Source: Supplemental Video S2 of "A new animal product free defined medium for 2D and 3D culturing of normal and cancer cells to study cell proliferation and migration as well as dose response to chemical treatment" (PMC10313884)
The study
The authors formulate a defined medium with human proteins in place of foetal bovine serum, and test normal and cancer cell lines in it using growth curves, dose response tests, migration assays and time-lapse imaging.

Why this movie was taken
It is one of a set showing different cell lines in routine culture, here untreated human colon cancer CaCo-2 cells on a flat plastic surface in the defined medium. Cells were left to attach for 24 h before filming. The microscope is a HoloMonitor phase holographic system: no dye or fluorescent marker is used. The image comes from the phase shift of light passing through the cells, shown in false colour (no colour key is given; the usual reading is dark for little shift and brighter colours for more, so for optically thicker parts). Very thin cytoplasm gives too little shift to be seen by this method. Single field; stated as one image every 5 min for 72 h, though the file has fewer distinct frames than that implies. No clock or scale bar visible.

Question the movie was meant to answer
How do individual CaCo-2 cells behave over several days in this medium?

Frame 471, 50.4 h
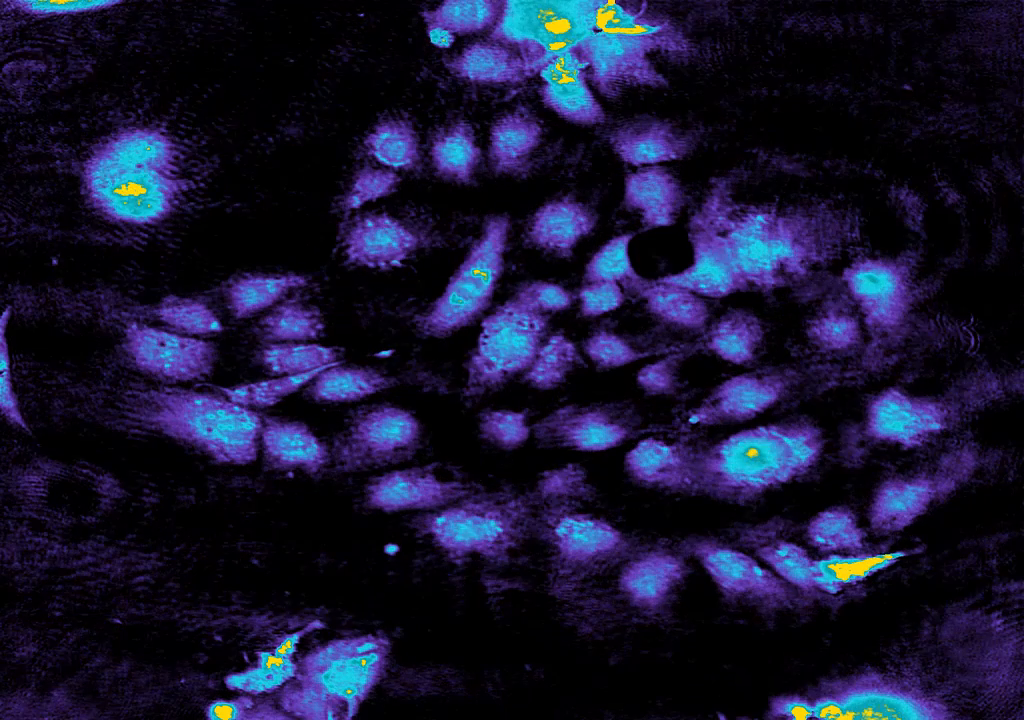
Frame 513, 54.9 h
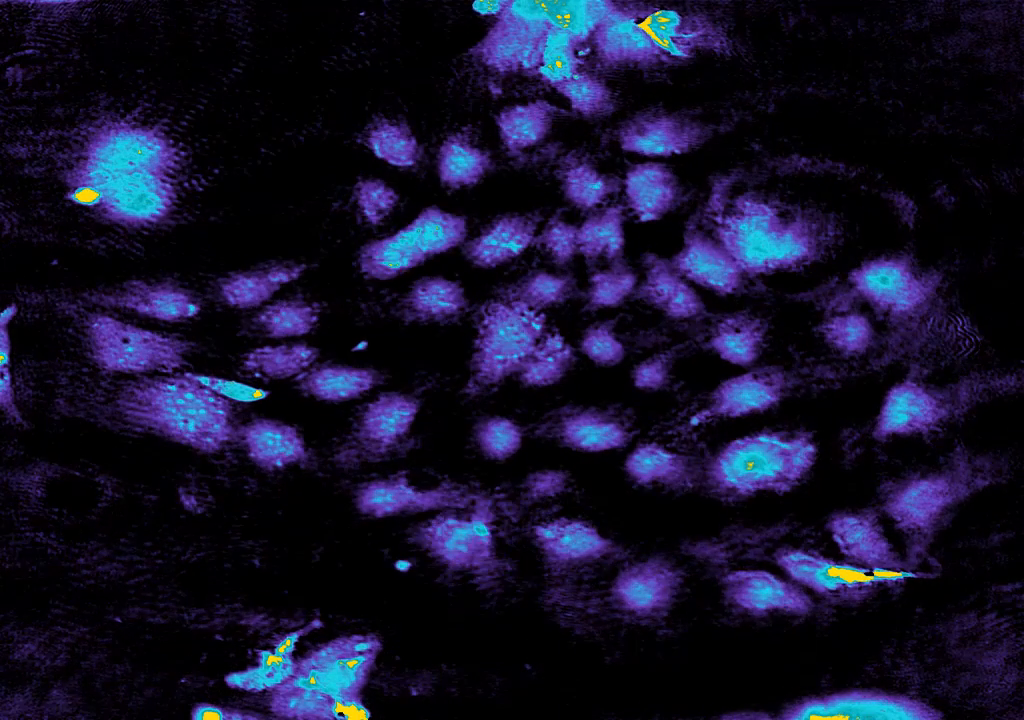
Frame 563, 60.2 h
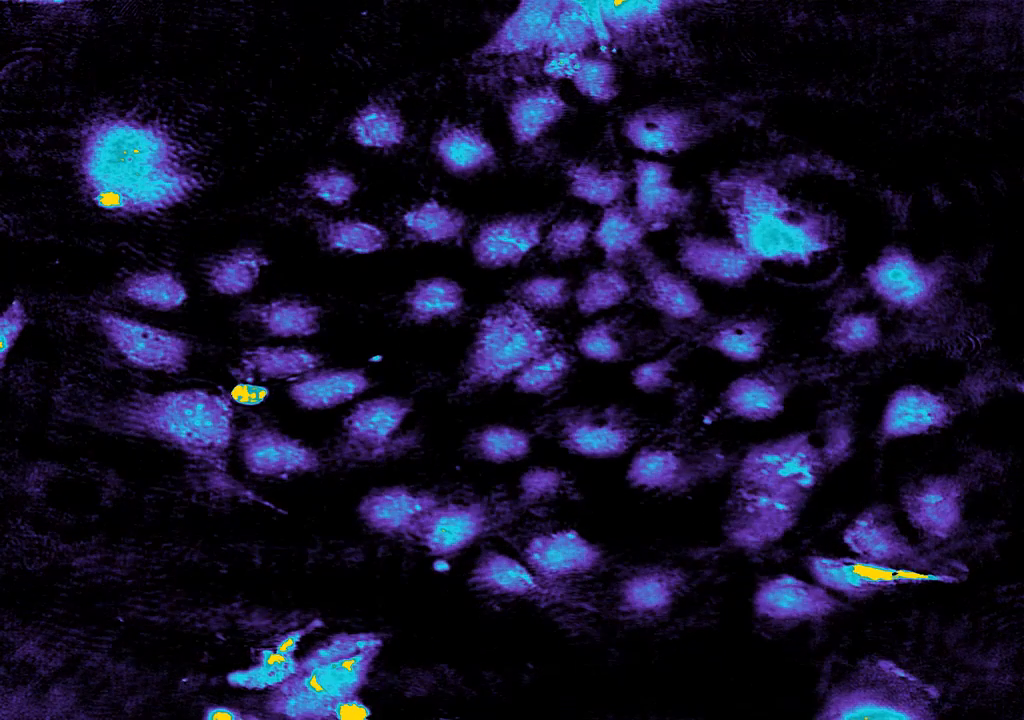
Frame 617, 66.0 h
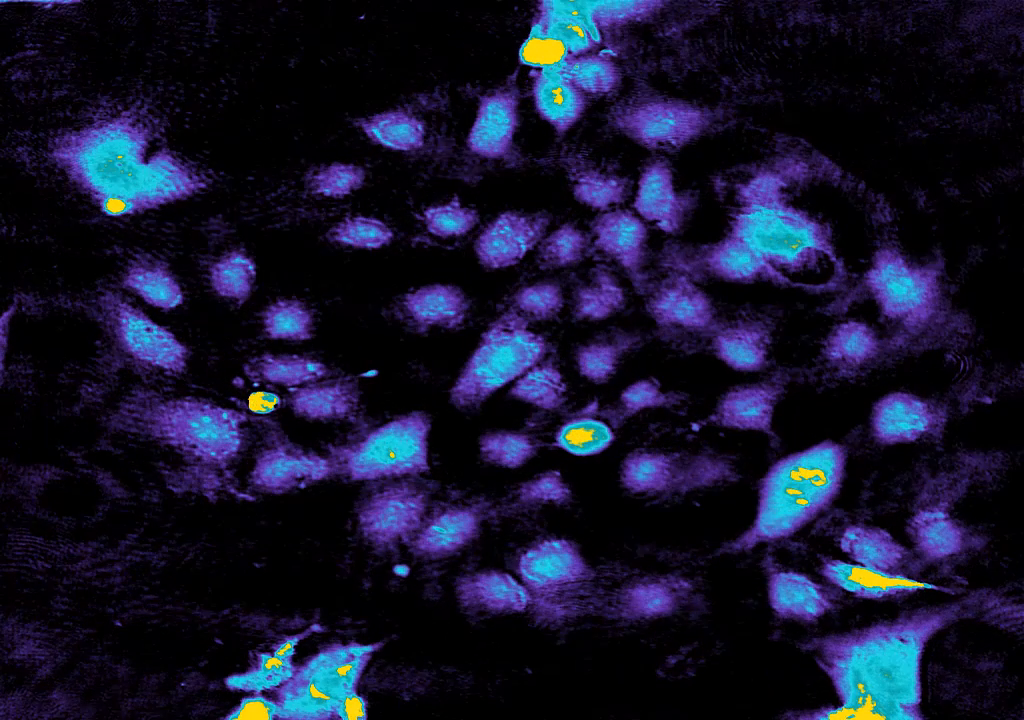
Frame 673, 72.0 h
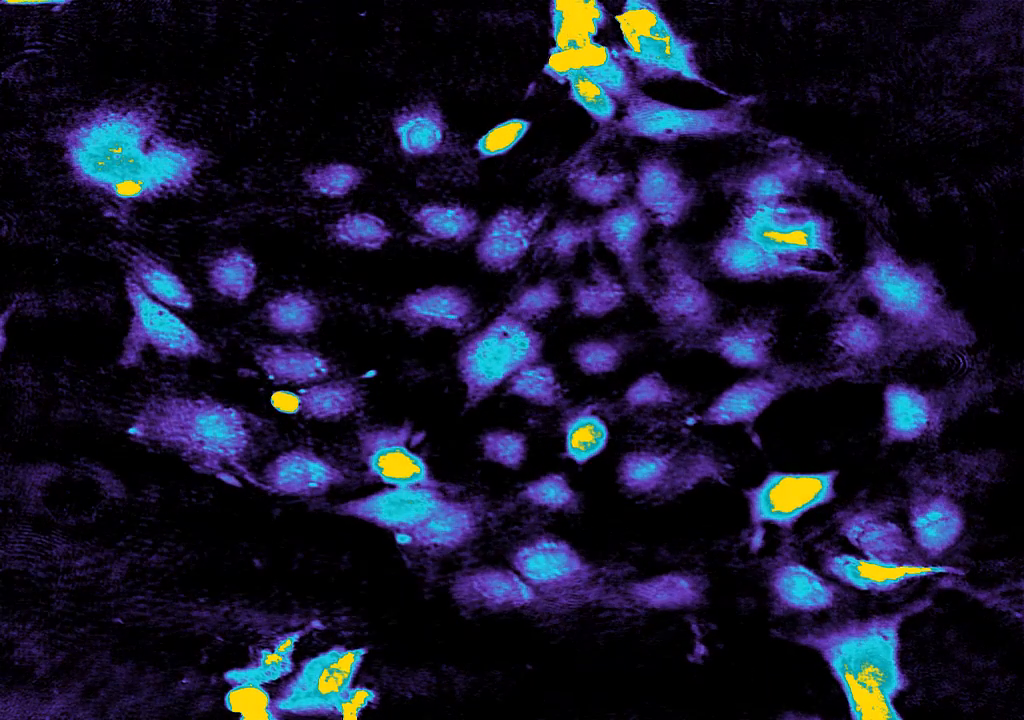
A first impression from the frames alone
Field-wide switch from completed divisions to rounding without division after about 57-61 h. Seen: no division clearly finishes after about 57 h, yet several cells far apart become thick and compact between 61 and 70 h and stay so. The separate group at the bottom edge also changes from a broad mound into a thick, tethered, tapered body by 64 h, so the change is not confined to one island. Many interior cells stay flat. Earlier rounded cells split within about one to three hours. Inference: a shared cause such as depletion, pH, light dose or cumulative stress may act selectively on cells that enter mitosis (spindle-checkpoint arrest) or loosen adhesion. Selectivity is the odd part, because general toxicity should affect flat neighbours too.

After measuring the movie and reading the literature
Late cell thickening and missing divisions in CaCo-2
In the last fifth of one film of colon cancer cells, no new division was found and cells at seven places became thicker, but the film cannot tell whether these cells were contracting, starting to die or delayed in division.

What could not be tested comes first. Deciding between contraction, death and mitotic delay needs death and mitosis markers, longer filming, more CaCo-2 fields, and a medium or light control. None is available: 0 of 3 other movies opened shows CaCo-2.

What is seen is narrower than the first reader's claim. In one film, all 7 sites chosen for looking thick (5 single cells, 2 multicellular masses) gain saturated area in the last 132 frames. Across the field this area rises from 0.21% to 1.45%, although frame 1 already had 0.72%. No completed split was found after about frame 541. An unblinded count of 18-22 earlier splits predicts four to five, giving P of 0.005-0.020 for a window chosen afterwards.

Several measurements go against a clean switch. Five thick bodies or collapses before frame 550 did not split when watched, and some of them re-spread. Footprint loss was measured in only 2 of 5 single-cell boxes; the other 3 were flat or larger, though the boxes include neighbours. The left cell was saturated for about 22 frames before the film ended, no longer than ordinary mitoses, and ended rounded. The bottom-right group moved into view before thickening.

Whether flat neighbours also slow is unresolved. The fastest tracked nuclei are slower at the end and decorrelation falls, but median displacement does not fall below earlier lows and a stricter mask found no late minimum. Selectivity is neither shown nor excluded.

One giant lower-right cell reorganises ring-like material into two clusters at frames 549-565, then contracts. Failed mitosis, organelle movement and early death all remain possible.

The hours are doubtful: 673 frames at 5 min is exactly 56 h, while S3 and S4 have counts that fit 72 and 96 h.

My best reading, about 50%, is contraction or loosened adhesion in a subset of cells, perhaps with early shrinkage-type death, and fewer divisions late in one run. Chance plus censoring is about 25%; mitotic delay in one to three cells about 15%. Any shared cause is untested. Rounding, area loss and high phase density are established signs of one type of death, but blebbing was not clear here. S3 stayed motile and S4 slowed gradually, in other cell lines. The source passages mention only several divisions; Fig. 1 was the only figure opened, and the static CaCo-2 image in the supplement was not seen.

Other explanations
1. Chance plus censoring, about 25%: a pause in divisions and independent contractions of a kind seen from the start. For: one field, post hoc window, P only 0.005-0.020; a clustered contraction at 319-343 was followed by divisions. Against: seven sites gain thickness within about 130 frames.
2. Delay or arrest in mitosis in some cells, about 15%. For: interior oval, left and top isolated cells end compact; the oval stays saturated from about 595 to 673; the giant lower-right cell reorganises ring-like material into two clusters at 549-565 without splitting. Against: no plate is resolved; the left cell is within normal duration; the lower-right cell has an angular, tethered outline; multicellular masses contract too. Field-wide selective arrest is less likely than arrest in one to three cells.
3. Fewer divisions from crowding, about 5%: does not explain contraction of edge or isolated cells.
4. Display, focus or field artefact, about 5%: flat cells and background keep their level in the same frames, but no fixed object was measured.

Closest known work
Nearest opened: PMC6994697 (passages). In drug-treated prostate cells imaged by quantitative phase, apoptotic-type death shows reduced area, gradual rounding, loss of surface contact and high density, then blebbing. Same: thickening, with area loss in some cells. Differs: induced death with caspase and PI markers; no clear blebbing here.
PMC9047449 (opened, passages): H2O2-treated RPE-1; apoptosis as shrinkage, with end-point stains.
PMC10313884 (source, opened, passages): same movie, late change not reported.
PMC10620154 (not opened; abstract): light prolongs mitosis in fluorescence imaging; dose here unmeasured.
Left as new: only that similar thickening, with no split found, occurs in untreated CaCo-2 in one film in this medium. Searches in checks found no report of that, but were limited.

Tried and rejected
Duplicated frames and whole-field drift: none or about 1 downsampled px (4 px). Time gap at frames 319-325, the largest step in the film: not shown, not fully excluded. Automated blob linking to count divisions: too many false links. Window tracking: first try failed; second kept only 1-13 nuclei, with low late motion (median 0.7-1.4 px) that overlaps earlier values. Strict flat-pixel decorrelation: did not confirm a late freeze. Fixed reference box: missed its object. Paclitaxel spheroid as arrest control: too dense.

